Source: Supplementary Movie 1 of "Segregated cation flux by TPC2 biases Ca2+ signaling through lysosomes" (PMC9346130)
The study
TPC2 is a cation channel of lysosomes that can pass calcium and sodium. The authors apply two cell-permeable activators, TPC2-A1-N (mimics the messenger NAADP) and TPC2-A1-P (mimics the lipid PI(3,5)P2), alone or together, and measure ion fluxes, calcium signals and lysosome behaviour.

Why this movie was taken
It is one of three matching recordings (each agonist alone, then both) of subcellular calcium. This one has TPC2-A1-N alone, 30 µM, added to the chamber during filming; a # in the frame marks the addition. The cells are wild-type HEK-293, without added TPC2, loaded with the calcium dye Cal-520 (green, brighter when cytosolic calcium rises) and, according to the methods, the calcium buffer EGTA-AM and a caged IP3. TIRF microscopy shows only a layer about 140 nm deep at the coverslip. Single panel; captured at about 50 frames per second; printed clock 0 to 73 s. Scale bar 10 µm.

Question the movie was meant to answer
Does calcium near the base of the cells change after the agonist is added, and if so, where, when and in what form?

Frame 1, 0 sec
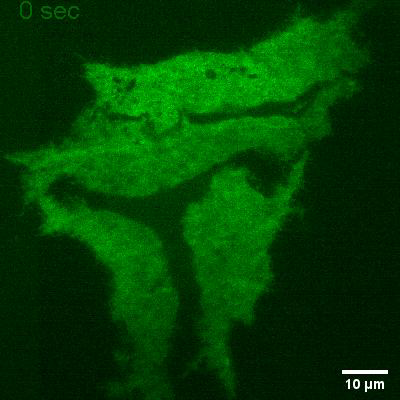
These HEK-293 cells rely on steep calcium gradients: pumps keep cytosolic calcium near 100 nM, while the endoplasmic reticulum and the acidic lysosomes store far more. TPC2 sits in the lysosomal membrane, and these cells have only their own native copies. TPC2-A1-N, which mimics NAADP, should open it and let calcium leak into the cytosol beside each lysosome. In other cells, such small leaks can be amplified by IP3 receptors on the neighbouring ER. The EGTA loaded here should mop up calcium as it spreads, so that any release stays as brief local spots rather than merging into a wave. The caged IP3 should be inert unless light uncages it.

The cells appear to be at rest. About four spread cells press their bases against the coverslip, and Cal-520 fills each footprint fairly evenly, with no discrete bright spot that stands out as a release site. The agonist mark is absent, so this is the baseline. The uppermost cell is brighter than its neighbours, but this probably reflects dye loading or closer adhesion, since Cal-520 intensity alone does not give absolute calcium. The small dark patches in it are probably places where the membrane lifts away or organelles exclude dye. A single frame cannot rule out spontaneous brief events.

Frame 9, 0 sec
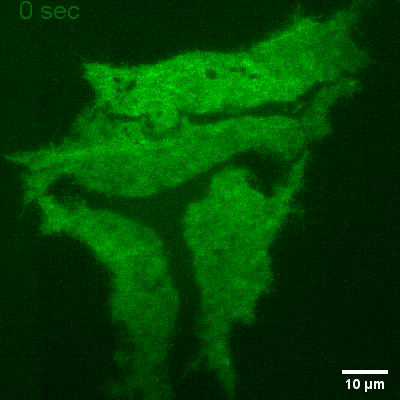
The cells stay at rest: in this first fraction of a second, before any agonist mark, no part of any footprint brightens beyond the flicker between neighbouring frames. Cal-520 keeps the same level in each cell and the uppermost cell remains the brightest, so calcium entry and leak near the base are probably still balanced by pumping and buffering.

In HEK cells studied the same way, puffs from IP3 receptor clusters rise in about 20 ms and last only about 30 ms at half height (PMC6127726), so an interval this short could catch one, but none stands out here. The fine grain that shifts across the cell bases is camera noise and compression, not release. The dark patches in the uppermost cell and the gaps between cells also hold their places, which fits stable adhesion and dye exclusion. This is too little time to establish how often spontaneous events occur.

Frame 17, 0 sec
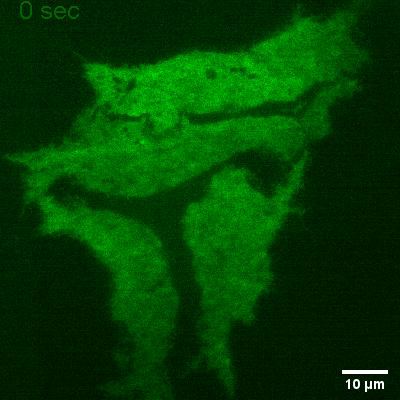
The cells remain at rest, with no general rise in basal calcium and no agonist mark yet. Cal-520 holds its level across all the footprints, so entry, leak, buffering and pumping still appear balanced.

The one feature worth following is a tiny bright speck in the second cell, just beneath the rounded protrusion of the uppermost cell. It keeps its position and stands out slightly more at some moments, but the difference is close to the frame-to-frame flicker, and no halo of calcium spreads from it. It could be a weak spontaneous release from a single site, kept small by EGTA. It could equally be dye trapped in an organelle or vesicle near the coverslip, which would glow without any cytosolic calcium change. A release site should rise and decay, whereas trapped dye should persist or drift with its organelle. For now it is not evidence of a calcium event, and since it precedes the agonist mark it cannot be credited to TPC2-A1-N.

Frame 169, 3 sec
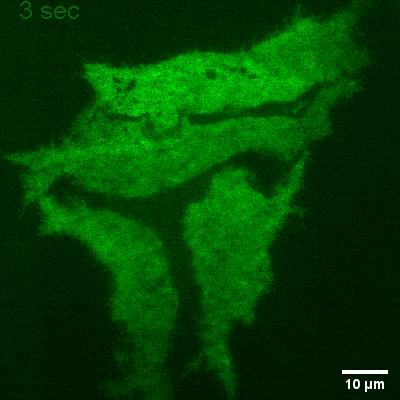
The cells are still at rest after three seconds, with no agonist mark. No local flash of Cal-520 spreads or recurs in any footprint. All four cells brighten together by several per cent in the last half-second; four separate cells are unlikely to raise calcium in step, so a small change in focus or illumination is the likelier cause. Calcium entry and leak therefore still seem matched by pumping and buffering, though puffs of a few tens of milliseconds could slip between the sampled frames.

The speck in the second cell, beneath the uppermost cell's protrusion, stays in place and keeps about the same contrast against its surroundings throughout. Anything that steady is no puff, which in HEK cells lasts only tens of milliseconds (PMC6127726), and no halo forms around it. Dye trapped in a vesicle, or a spot held close to the coverslip, is the likelier explanation. The dark patches in the uppermost cell largely keep their positions, as expected of dye-excluding organelles or lifted membrane rather than changes in calcium.

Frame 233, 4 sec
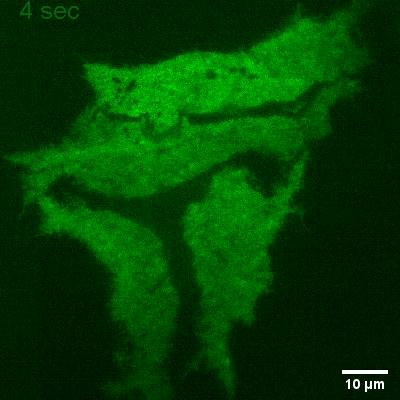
The cells are still at baseline, with no agonist mark and no calcium release that stands out. Cal-520 peaks slightly at about 4 s and then slips back by a few per cent in all four footprints at once, completing the shared rise that began a moment earlier. Such synchrony across separate cells points to focus or illumination rather than calcium. The weak speck below the uppermost cell's protrusion simply persists, without flaring, so nothing here supports a release site.

The only other hint of change is in the small dark patches near the uppermost cell's upper edge and beside its protrusion in the second cell, whose outlines shift slightly. Dye-excluding vesicles moving in and out of the thin layer near the coverslip, or the same small change in focus, could explain this without any calcium change. Their identity is unknown: some could be lysosomes, but nothing here labels them. This quiet stretch gives a steady reference for local signals, though very brief puffs could still have been missed.

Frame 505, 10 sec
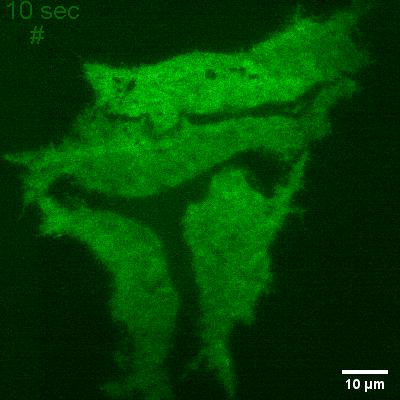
The cells reach the moment of treatment, with TPC2-A1-N marked as added at about 10 s, after six seconds in which their calcium is essentially at baseline. No release spot of cell-interior size appears and no rise spreads. The one brief flicker is a speck at the rim of the lower left cell, near the gap, at about 5 s, gone within a fraction of a second. It precedes the agonist, so at most it is a rare spontaneous event, and movement of a fine edge process could do the same.

The footprints slowly lose sharpness from about 5 s, then become crisper in all four cells in a single step as the mark appears. That is a reset of focus or a small jolt linked to the addition, not calcium. It must be kept in mind when judging anything that begins at this instant, especially at thin edges.

An immediate response would not be expected if the agonist must first mix through the chamber and cross the plasma membrane. The grains below the uppermost cell's protrusion keep recurring without a clear rise and decay, which favours uneven dye around organelles.

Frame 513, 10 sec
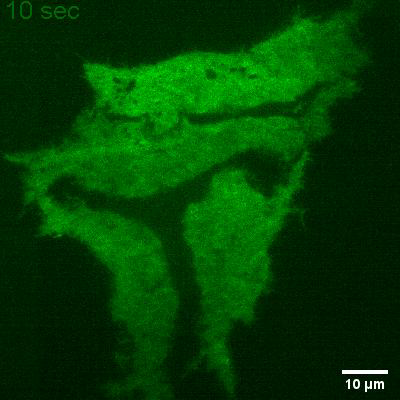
The cells show no clear calcium flare in the first fifth of a second after the mark, which has already gone. Faint local rises are just visible at two places: the upper end of the lower right cell's thin process, where it nears the second cell, and the central part of the uppermost cell above the cleft. Both are close to the flicker, and brief flecks also show at the rim of the lower left cell. They could be the very start of release, but thin edges change brightness readily when focus shifts, so they prove nothing yet.

The addition did disturb the recording slightly: the crisper look gained as the mark appeared persists in all four cells, although their outlines stay in place and no cell lifts. HEK-293 cells are known to carry the stretch-activated channel Piezo1, so a jet of fluid could let some calcium in across the plasma membrane. No cell-wide rise appears, which argues against a strong mechanical response. Whether the faint spots grow, or vanish with the disturbance, will tell more than this instant can.

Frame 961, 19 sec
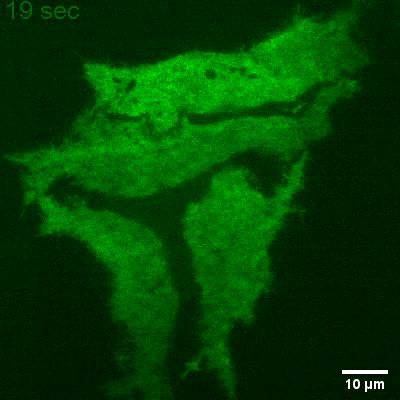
The uppermost cell answers first with a clear calcium release site, within about 2.5 s of TPC2-A1-N being marked. In its central part, just above the cleft, a weak rise at 10.3 s comes and goes, then Cal-520 flares at 12.6, 13.0, 13.4 and 14.4 s by roughly 50–65 per cent in a spot about 3 µm wide, and falls back by 15 s. The brightest flashes each last a sample or two, about 0.15 s apart. The site lies inside the footprint, away from any edge, so edge movement cannot explain it, and a focus change would not make it stutter.

Other cells join in. The lower right cell's thin process flashes to about twice its level at 11.5 s for less than 0.3 s, and a fine branch at its tail brightens at 19 s. The tip of the thin flap beyond the second cell's far end flickers from 18 s, and the far rim of the uppermost cell flares at 13.7 s.

Similar local signals evoked by TPC2-A1-N elsewhere persist in HEK cells lacking all IP3 receptors (PMC10931537), so TPC2 on a lysosome could be the direct source; recruited IP3 receptors remain possible. Cell-wide brightness drifts together, so no wave has formed.

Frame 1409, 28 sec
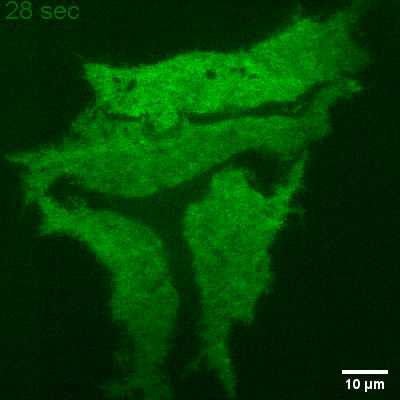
The lower right cell now gives the strongest release, before all the cells fall quieter. Along its thin process, Cal-520 climbs from 19.1 s, peaks at about 20 s and again at 20.7 s, and is back by 21.3 s. This is a fluctuating signal of about two seconds, far longer than a single HEK puff, so it implies repeated openings or a small sustained leak. The uppermost cell's central site fires again, more weakly, at 20.5 and 21.2 s, in the same place as before, which supports a fixed site rather than a drifting dye-filled vesicle. Brief flickers also recur at the tip of the flap beyond the second cell and at the lower left cell's rim; such fine edges could partly be moving.

After about 24 s little fires until a small rise at the lower right cell's margin near 28 s. So the first burst of activity fades although the agonist is still present, perhaps because local stores run down or channels desensitise.

All four cells brighten together by several per cent to 23 s and then dim together. Their synchrony points to focus or illumination, not a shared calcium rise. The grains below the uppermost cell's protrusion continue as before treatment and cannot be credited to the agonist.

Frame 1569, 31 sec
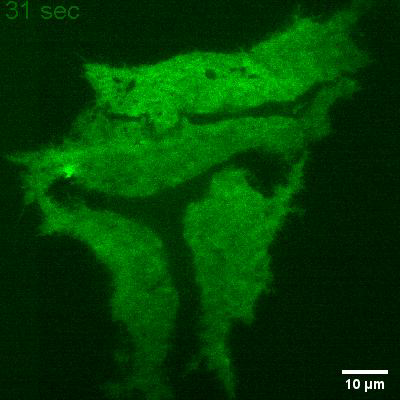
The second cell switches on the strongest calcium source so far, about 21 s after TPC2-A1-N was added. At its margin, where it narrows beside the gap above the lower left cell, Cal-520 jumps to about three times its resting level between one sample and the next, within 0.15 s, in a spot about 2.5 µm wide. A weaker halo reaches into the neighbouring cytoplasm, while the bodies of all four cells show no matching rise. The jump is far larger than the stuttering flares in the uppermost cell and the lower right cell's process, and the halo shows calcium spreading from a source.

Before it, the cells give only small edge signals: flickers at the tip of the flap beyond the second cell near 28.5 s, and a modest rise at the lower right cell's margin.

Channels opening together would explain so abrupt a start: TPC2 on one or more lysosomes, or a cluster of IP3 receptors on the ER that such a leak has sensitised. A source at the cell edge could also be calcium entering through the plasma membrane. EGTA and pumps probably keep the halo small. Whether it decays quickly, like a puff, has yet to be seen.

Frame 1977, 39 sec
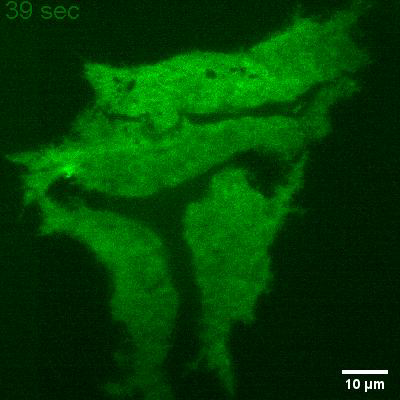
The second cell's calcium source switches off, then switches on again in the same place and stays on. The first flare lasts about 0.45 s and is over by 31.7 s. The site is silent until 35.2 s, then returns to nearly the same height within about 0.15 s and holds an almost flat plateau, nearly three times rest, through 39 s without once dropping out at samples 0.14 s apart.

Such square steps look like channels locked open, and are hard to build from separate puffs, which in HEK cells last about 30 ms (PMC6127726) and would leave a ragged trace. A sustained leak is a better fit, whether through TPC2, through ER channels held open, or through the plasma membrane at this margin.

The output now also reaches the rest of this cell. Its narrow end brightens by more than a quarter and its middle by about a tenth by 39 s, while the other cells show no comparable rise. The rise is graded, strongest near the source, and takes seconds, so calcium is probably diffusing out through a buffered cytoplasm rather than travelling as a regenerative wave. EGTA therefore slows the spread but does not fully confine it.

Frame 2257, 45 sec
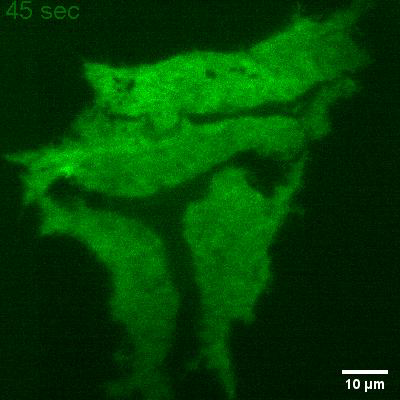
The second cell's source keeps pouring out calcium almost steadily, while the uppermost cell opens a second release site of its own. At the second cell's margin, Cal-520 sags only slowly, by about an eighth between 39 and 45 s, without a break. The rest of that cell keeps filling: by about 45 s its middle is some 15–20 per cent above its earlier level, and even its far end has risen. Extrusion and buffering are therefore not keeping up with the leak. A gentle sag could mean partial channel closure or a slowly falling store, but a source this steady is drawing on something large or replenished.

In the uppermost cell, the patch between its dark spots and blunt end flares at 41.9 and 43.1 s and, less sharply, at 44.1–44.5 s. The first two are each gone within about 0.3 s, and the area does not always return fully to rest. This is a different place from its earlier central site. A brief flare also appears on the second cell's margin near its far end at 44.6 s.

The bodies of the two lower cells stay level, which makes a shared imaging change an unlikely cause of the second cell's rise.

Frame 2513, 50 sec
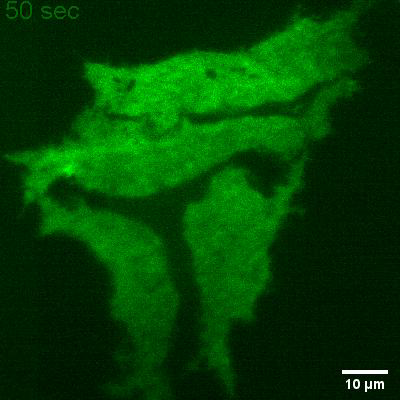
The second cell's source holds steady, and the whole cell is now filled with extra calcium. At the margin beside the gap, Cal-520 stays at a near-constant plateau through 50 s, with no real closure in fifteen seconds. Its narrow end is about 45 per cent above the level before the source opened, its middle just over 20 per cent and its far end about 17 per cent. This falling gradient away from one point is what diffusion from a steady leak would give; the other cells do not share it, so it stops at the cell's border.

So long an output bears on the source. One lysosome holds so little free calcium that it could hardly sustain this alone. Many lysosomes together, the larger refillable ER, or entry through the plasma membrane at this edge would all serve, and the movie does not separate them.

Briefer events continue elsewhere. The second cell's far end flares at 46.5 s, for less than 0.3 s, and again at 47.4 s. The uppermost cell's site by the dark spots gives a weaker flare at 46.6 s, and the lower right cell's tail tip flashes near 48 s. Long leak and short flare thus coexist, probably reflecting different sites or channel behaviour.

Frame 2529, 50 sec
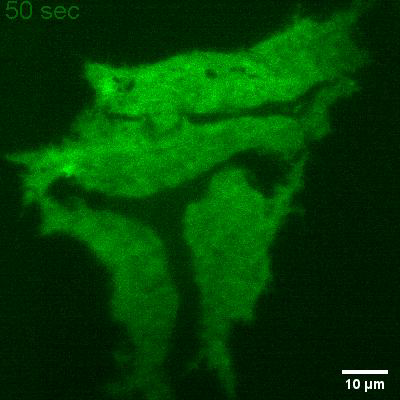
The uppermost cell's site beside the dark spots fires again, about 40 s after TPC2-A1-N was added. Between those spots and the blunt end, Cal-520 jumps within about 0.15 s from near background to a patch about 3 µm wide, roughly half as bright again as the resting cytoplasm. The dark spots and cell edges stay put, so refocusing is an unlikely cause. The return to the same place marks a fixed site. The speed and size would suit IP3 receptors opening together, but local events evoked by TPC2-A1-N in HEK cells without IP3 receptors have the same size and time course (PMC10931537), so appearance alone cannot name the channel. Its decay is not yet visible.

The second cell's source stays lit throughout, about 20 µm away, and its spread of extra calcium stops at the border with the uppermost cell. The two sites therefore probably fire independently. Activity in separate cells favours a shared cause such as the agonist over one damaged margin. The lower cells stay quiet in this brief interval.

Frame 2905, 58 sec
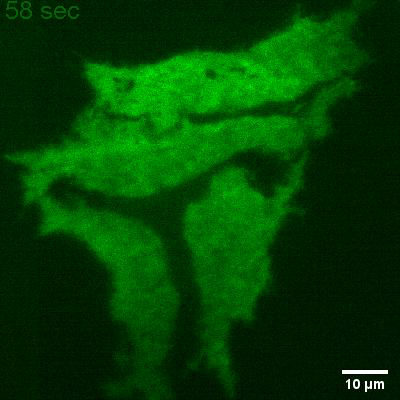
The second cell's long leak now ends, in two stages. The source at the margin holds its plateau to about 54.3 s, drops to less than half within a second, then fades slowly and is still clearly above rest at 58 s. The fast step suggests many channels closing together. The slow tail could be a few left open, or calcium draining from a cell that had filled. The rest of that cell peaks at about 54–56 s and only then starts to ebb, as expected if the margin was its supply and pumps are now catching up. Which channels closed, and in which membrane, the movie does not tell.

The uppermost cell's site beside the dark spots is busier than the margin site is steady. It flares again at 51.1, 53.0 and 54.5 s, and most strongly at 56.6 s for about 0.4 s, with small activity between. That repeated, incomplete recovery fits a cluster or group of lysosomes firing every one to two seconds.

The lower cells are not silent: the lower right cell's tail tip flashes at 56.5 s, and the lower left cell's foot gives a single blip at 57.3 s. No wave forms.

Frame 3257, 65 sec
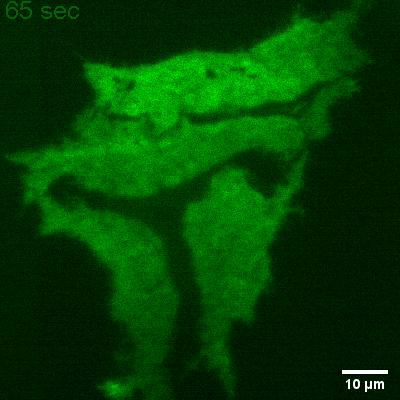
The lower left cell begins a strong local calcium signal in the thin foot at its tail, about 53 s after TPC2-A1-N. After a small pulse at 62.6 s, Cal-520 climbs from 63.3 s in steps, with a first crest at 63.6 s and a higher one at about 64.8 s, in a spot about 3.5 µm wide, while the cell's body stays at baseline. The stepped climb suggests repeated or added openings rather than one puff. Calcium entry at the edge is possible; a foot simply pressing closer to the coverslip would not be expected to pulse like this.

The uppermost cell's site by the dark spots fires its longest burst yet: short flares at 60.1 and 60.4 s, then about 0.7 s of sustained signal around 61 s, spreading to about 5 µm wide. Longer, wider release at the same site suggests more channels or neighbouring clusters taking part.

The second cell's margin finishes its slow fade and is back near rest only at about 63 s, and the extra calcium throughout that cell ebbs with it. Clearance by pumps and exchangers is thus much slower than release.

Activity in all four cells after the agonist strengthens its case as the shared cause, but is not proof that TPC2 is the route.

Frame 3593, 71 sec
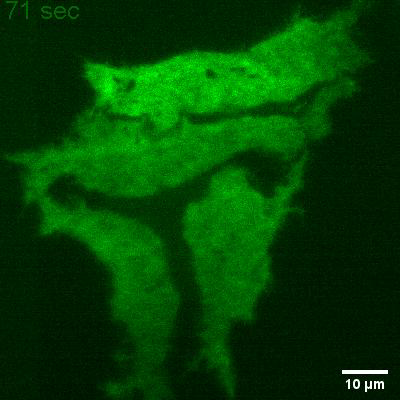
The cells keep releasing calcium at scattered sites, some old and some new. In the lower left cell, the foot's signal outlasts its peak with a second crest at 66.1 s, fades by about 67 s while the foot stays attached, and switches on again at 70.0 s at a lower, fairly steady level. A return at the same place makes it a recurring release site rather than a change of contact.

Brief flares appear elsewhere: a process in the gap beside the second cell's earlier margin site at 67.5 s, the second cell's far margin at 68.2 s for less than 0.3 s, and the lower left cell's rim at 69.3 s. The uppermost cell brightens modestly in its protrusion from about 66 to 68 s, and flickers at a spot toward its far end at 68–69 s. More sites are now active than in the first seconds after treatment.

The uppermost cell's main site fires again from 69.7 to 70.3 s and once more from 71.3 s. Each site keeps its own rhythm and no wave links them, consistent with local sources and EGTA slowing the spread. The second cell's first margin site stays off, and the rest of that cell is close to its earlier level.

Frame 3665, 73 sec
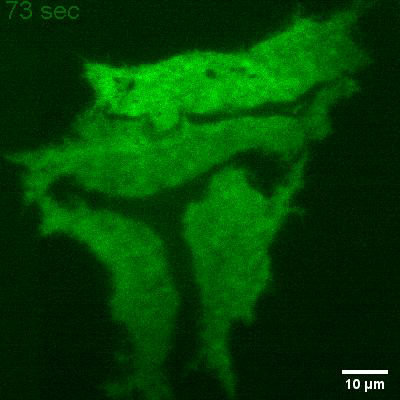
Two cells are still releasing calcium as the recording nears its end. In the uppermost cell, between the dark spots and the blunt end, Cal-520 stays about half above its resting level from 71.3 to about 72.7 s, and is still raised at 73 s. In the lower left cell, the foot's second signal continues to about 72.4 s and fades by 73 s. Both last far longer than a single HEK puff of about 30 ms (PMC6127726), so channels must reopen in quick succession or stay open as a small leak. The second cell's first margin site stays off.

Over the whole movie, calcium near the cell bases first flares clearly within about 1.5–2.5 s of TPC2-A1-N. It then appears in all four cells: as repeated flares of tenths of a second to two seconds at many small sites, as a foot signal of several seconds, and as one plateau of about 19 s that slowly raises calcium throughout the second cell. No regenerative wave crosses any cell. This pattern fits release through TPC2, with or without ER channels joining in, but neither store is labelled, and ten seconds of nearly quiet baseline cannot exclude rare spontaneous firing.

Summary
HEK-293 cells hold cytosolic calcium low against large ER stores and smaller lysosomal ones. TPC2-A1-N is meant to open native TPC2 on lysosomes. The four cells were nearly quiet until the agonist mark at 10 s, when focus also shifted slightly. Clear flares began within seconds: the lower right cell's process at 11.5 and around 20 s, and the uppermost cell's centre at 12.6–14.4 s. At 31.1 s the second cell's margin jumped to about three times rest for 0.45 s. It switched on again at 35.3 s and held a slowly sagging plateau to 54.3 s, then dropped and faded by about 63 s. Meanwhile calcium rose throughout that cell, from about 45 per cent near the source to 17 per cent at its far end, then ebbed. From 42 s the uppermost cell fired repeatedly beside its dark spots. The lower left cell's foot was active at 62–67 and 70–72.5 s. No regenerative wave appeared. Release through TPC2 fits, but the channels are not identified here.

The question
Largely answered for place, time and form. After the agonist, calcium rises near the bases of all four cells, mostly as local flares at many small sites, starting within about 1.5–2.5 s. It also includes longer signals and one 19 s plateau with a slow rise through its own cell. The 4 s frame shows the quiet baseline, 31 s the jump, 50 s two cells active 20 µm apart, and 65 s the foot. The companion movies strengthen the agonist's case: all three are nearly quiet before their additions. TPC2-A1-P alone then gives almost nothing except one site at about 50–54 s, which argues against a simple effect of adding fluid, and both agonists together give the strongest activity. One field each, no vehicle control and no TPC2-deficient cells leave cause open.

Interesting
First, which channel releases the calcium? Local TPC2-A1-N signals persist in HEK cells without IP3 receptors (PMC10931537), so they need not be IP3-receptor puffs. But in MEF, HeLa and J774 cells the compound raised calcium even without TPCs, mainly from the ER (PMC12446622). I am sure of the signals, unsure of the route. TPC2-knockout HEK cells, imaged the same way, would test it.

Second, the second cell's source opened and shut in steps and filled its cell slowly, with a gradient. The measurements are firm; diffusion from a sustained leak is my inference. Removing external calcium would separate membrane entry from store release.

Third, flares at the uppermost cell's main site recurred, often a second or two apart, beside dye-excluding spots that could be lysosomes. The repeats are certain, the link is a guess. Imaging LAMP1 with Cal-520 would test it.

